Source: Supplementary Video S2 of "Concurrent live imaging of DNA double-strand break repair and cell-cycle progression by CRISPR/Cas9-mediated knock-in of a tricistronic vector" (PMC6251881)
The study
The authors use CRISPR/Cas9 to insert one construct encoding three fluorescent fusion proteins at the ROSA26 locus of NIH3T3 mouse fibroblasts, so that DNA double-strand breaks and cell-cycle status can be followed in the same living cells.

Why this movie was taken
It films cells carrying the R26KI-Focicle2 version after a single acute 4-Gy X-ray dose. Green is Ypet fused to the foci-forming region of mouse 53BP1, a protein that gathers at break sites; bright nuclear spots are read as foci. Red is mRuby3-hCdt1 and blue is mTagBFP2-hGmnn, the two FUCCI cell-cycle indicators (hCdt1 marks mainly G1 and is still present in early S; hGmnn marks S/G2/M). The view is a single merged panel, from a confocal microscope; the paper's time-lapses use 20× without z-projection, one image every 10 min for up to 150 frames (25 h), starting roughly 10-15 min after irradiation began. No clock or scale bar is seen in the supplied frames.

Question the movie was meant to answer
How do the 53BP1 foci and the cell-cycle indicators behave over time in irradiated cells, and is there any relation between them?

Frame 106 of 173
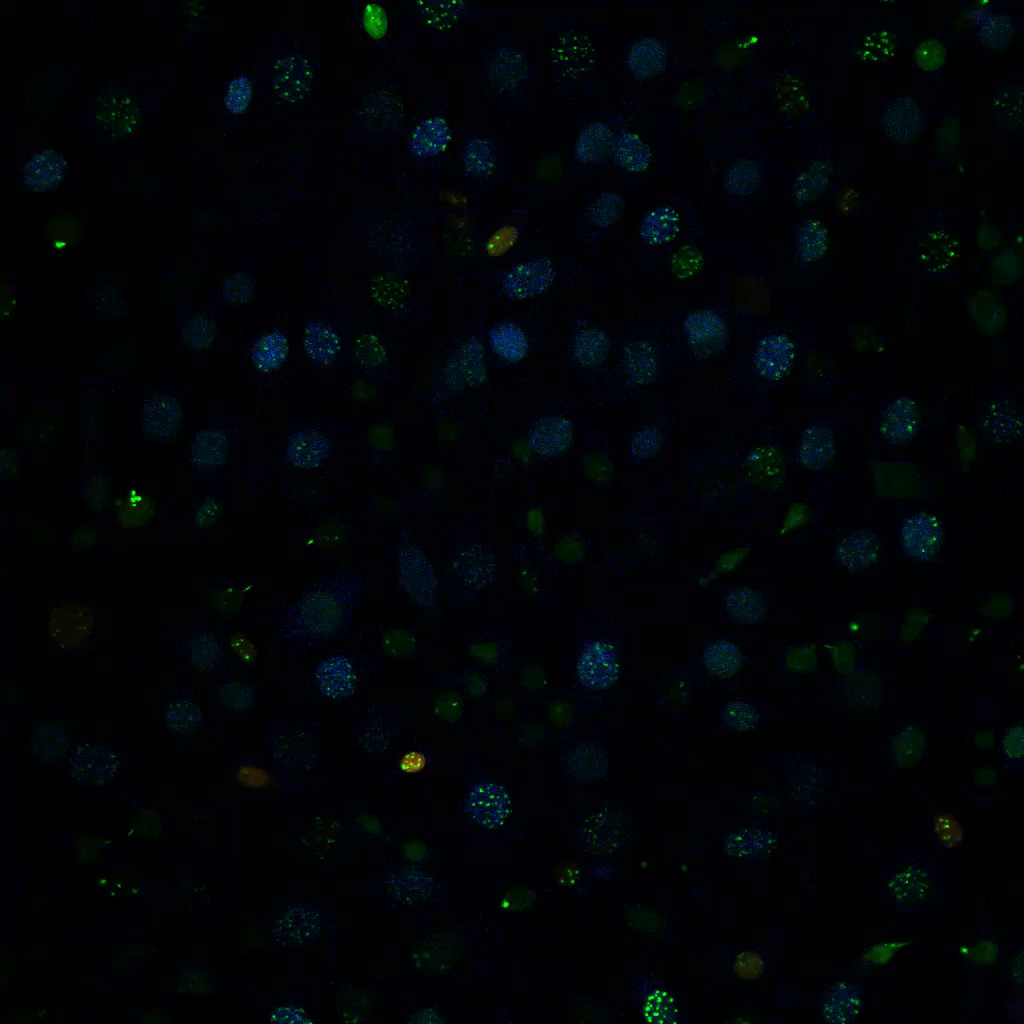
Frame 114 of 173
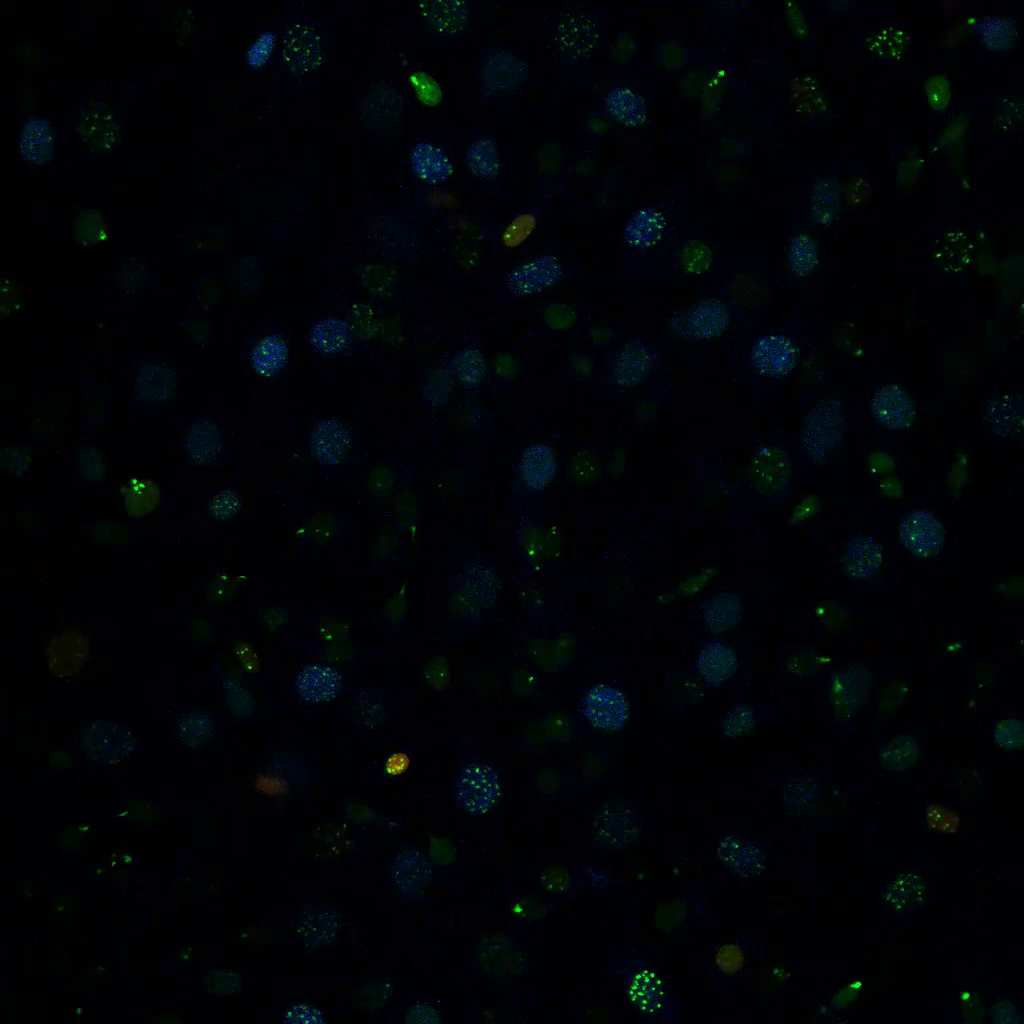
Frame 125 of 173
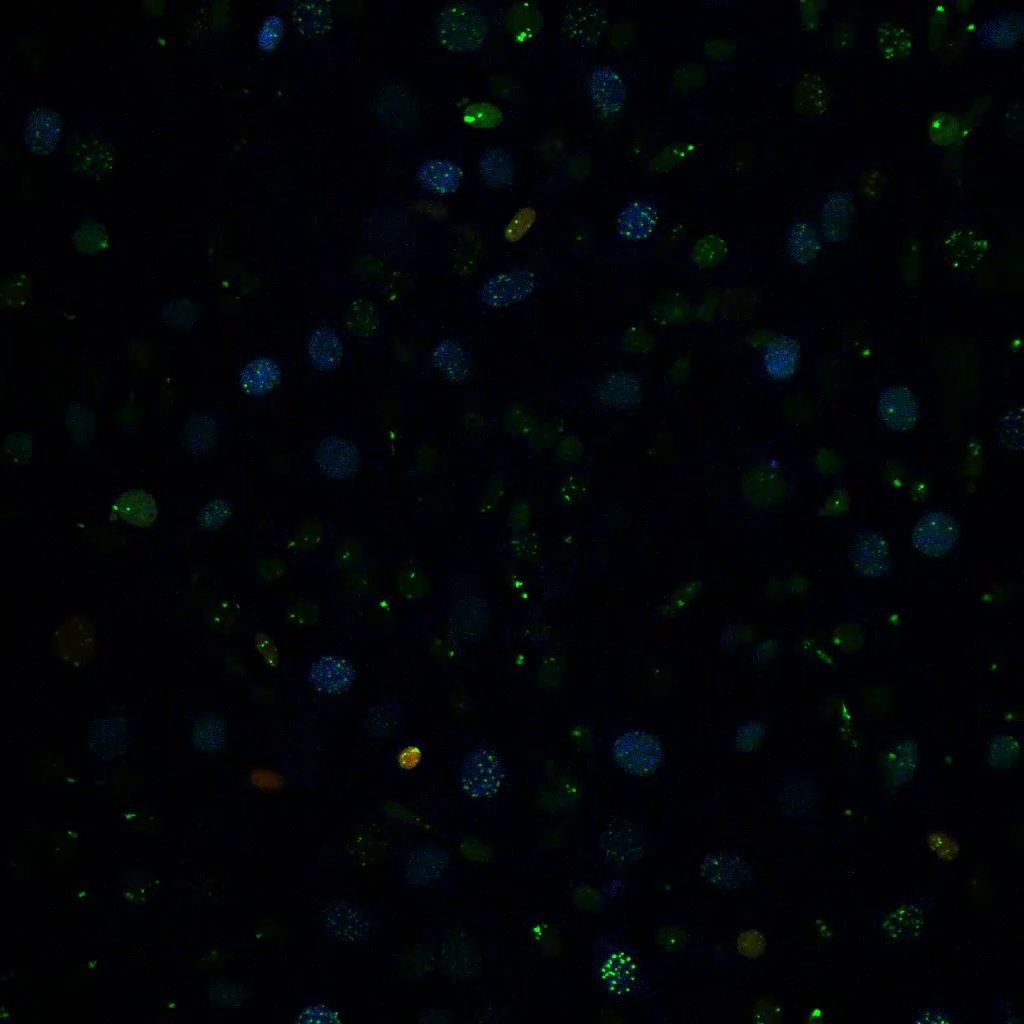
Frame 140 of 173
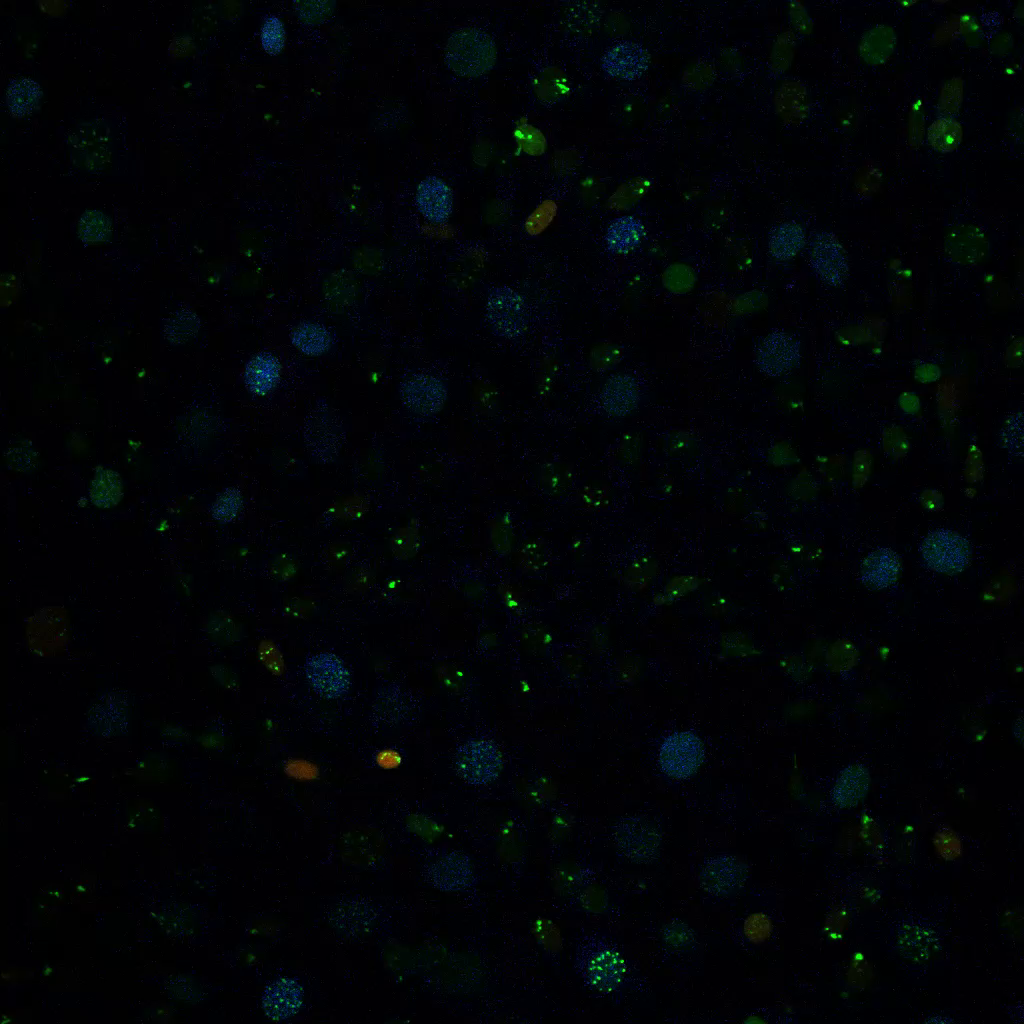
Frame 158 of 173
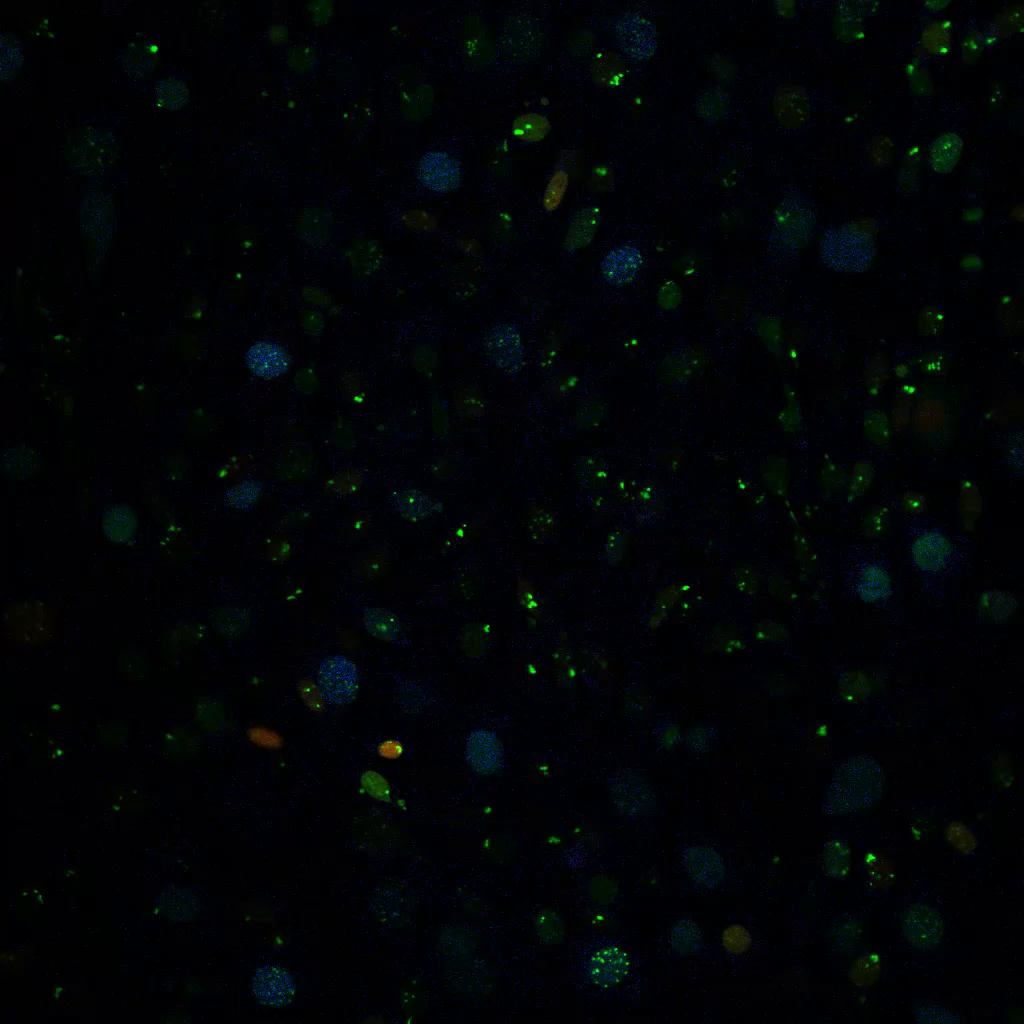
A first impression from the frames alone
Sister nuclei develop facing 53BP1-bright tails about an hour after division, then contract them to single bright spots. Frames: newly separated nuclei are often smooth, then gain bright tips or tails pointing toward each other; later the tails shorten to compact spots. The geometry and delay repeat in several pairs. Established: 53BP1 is kept off breaks in mitosis and rebinds in G1, and misjoined or under-replicated chromosomes form bridges. Inference: spots mark stretched or broken bridge ends, so many late foci are created by division rather than left over from X-rays. Counting them as residual radiation foci would mislead.

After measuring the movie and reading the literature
After X-rays, some sister nuclei grow facing tails
After 4 Gy of X-rays, 7 of 24 scored dividing mouse fibroblasts left sister nuclei with facing tails rich in the DNA-break protein 53BP1, as if a DNA bridge had been stretched between them; none of 37 divisions in the paper's one unirradiated movie did.

What could not be shown comes first. There is no DNA, lamin or bridge marker, so bridge identity, breakage and origin are untested, and the inhibitor tests cannot be run. The proposed angle test found no difference from unirradiated cells: 8 of 17 spotted daughters against 3 of 8.

Cells hit with 4 Gy stay hGmnn-positive with many 53BP1 foci and divide late. In 7 of 24 scored divisions the sisters then show 53BP1-bright tails on their facing sides, on both sisters in at least 4. Some nuclei are first drawn into teardrops; tips brighten 30-50 minutes after separation; in 2 pairs a thin thread crosses the gap. Timing uses the 145 unique images, because about every sixth frame is a repeat.

The paper's one unirradiated movie had none in 37 divisions, p=0.0008. Dropping the divisions I had added by hand leaves 5 of 20 against 0 of 37, p=0.0037. The scoring was only partly blind, sisters are often lost, and wider crops still showed no facing tail in the control. It remains one movie against one.

Contraction is not general. One tail rounded up in 40 minutes; one stayed mostly rod-like for five hours; both tails of a third pair lengthened. Round spots also occur in unirradiated daughters, so a round spot alone does not mark an old bridge.

For the tailed pairs, chromatin bridges bound by 53BP1 after mitosis are the best reading, about 80%. Inherited breaks relit in G1 fit many internal spots but not mirrored tails. That many late foci are created by division is not established: 17 of 24 divisions had no clear tail, low-hGmnn bright spots did not clearly rise (27 at frame 48, 25 at frame 168), and the control also gains bright spots.

The source paper does not report this. Fig. 4C plots this experiment pooled over all nuclei; Figs 2 and 3 and the supplement passages show nothing of it.

The kind is known. The nearest paper opened reports bridges in irradiated cells and 53BP1 missing from broken bridges in mitosis. G1 53BP1 bodies after bridge damage are also published. What I did not find, in a search limited mostly to open titles and abstracts, is a live view of 53BP1 filling facing tails after X-rays and staying elongated for hours; another study found little interphase damage marking on broken bridges. H2B beside the same reporter would decide it.

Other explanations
1. Unrepaired X-ray breaks inherited and relit in G1 without a bridge (12% for the tails; likely for many internal spots). For: 53BP1 spots fade before division and reappear after; angle data do not separate. Against: does not predict paired facing tips (at least 4 pairs), teardrops or threads (2 pairs).
2. Ordinary 53BP1 nuclear bodies (3% for tails; plausible for round spots). For: S1 daughters also gain single bright spots (#37, #49). Against: 0/37 facing tails in S1.
3. Midbody or cytoplasmic reporter, aggregates, dying or stretched cells (5%). For: no DNA marker. Against: not seen in S1; brightens over tens of minutes at nuclear tips.
4. Neighbouring cells' spots: explains some loose tiles (#6, #29) and contaminates the angle test; not the mirrored pairs.
5. Repeated frames, saturation: affect timing or brightness only.
6. Sampling: hand-added cases inflate the rate; removing them leaves 5/20 versus 0/37, p=0.0037.

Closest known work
Nearest: PMC8505897 (opened by passages). Same: bridges in irradiated MCF10A (2.5 Gy) and CRISPR-bridged RPE1; break markers on ends; live MDC1 recruitment then retraction; 53BP1 absent from broken bridges in mitosis. Differs: the passages read do not follow 53BP1 live on bridge remains in G1 sisters.
PMC7347108 (opened by passages): bridges break by actomyosin force and leave stubs; most broken bridges show little gamma-H2AX in interphase; not X-ray.
PMC10131833 (opened by passages): bridge damage raises G1 53BP1 bodies; topoisomerase inhibitor, fixed cells.
PMC5813243 (opened by passages): ultrafine bridges and G1 53BP1 bodies in 53BP1-deficient cells.
PMC4479605 (opened by passages): live 53BP1 with H2B across generations after X-rays; no bridge or tail in passages read.
Abstracts only: PMC4718638, PMC12528419, PMC6751209, PMC5751214.
Left as new: live timing (30-50 min) of the reporter on facing tails after X-rays, and tails that stay elongated for hours in the 2 pairs measured.

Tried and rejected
First detectors kept foci-bearing nuclei or missed S1 divisions; replaced. Angle test: 8/17 versus 3/8, no difference from S1, contaminated. Spot rate at 60 min: 11/16 versus 3/12, p=0.054. Contraction tracks for #13 and #14 upper lost; #23's already compact. Brightest-spot count rises in the main movie (18 at frame 85 to 74 at frame 145), and in S1 less steeply (39 to 72 at peak), so it does not prove that division makes foci. Low-hGmnn spots do not show a large rise. Wider crops found no S1 tails but many sisters are lost in crowding.

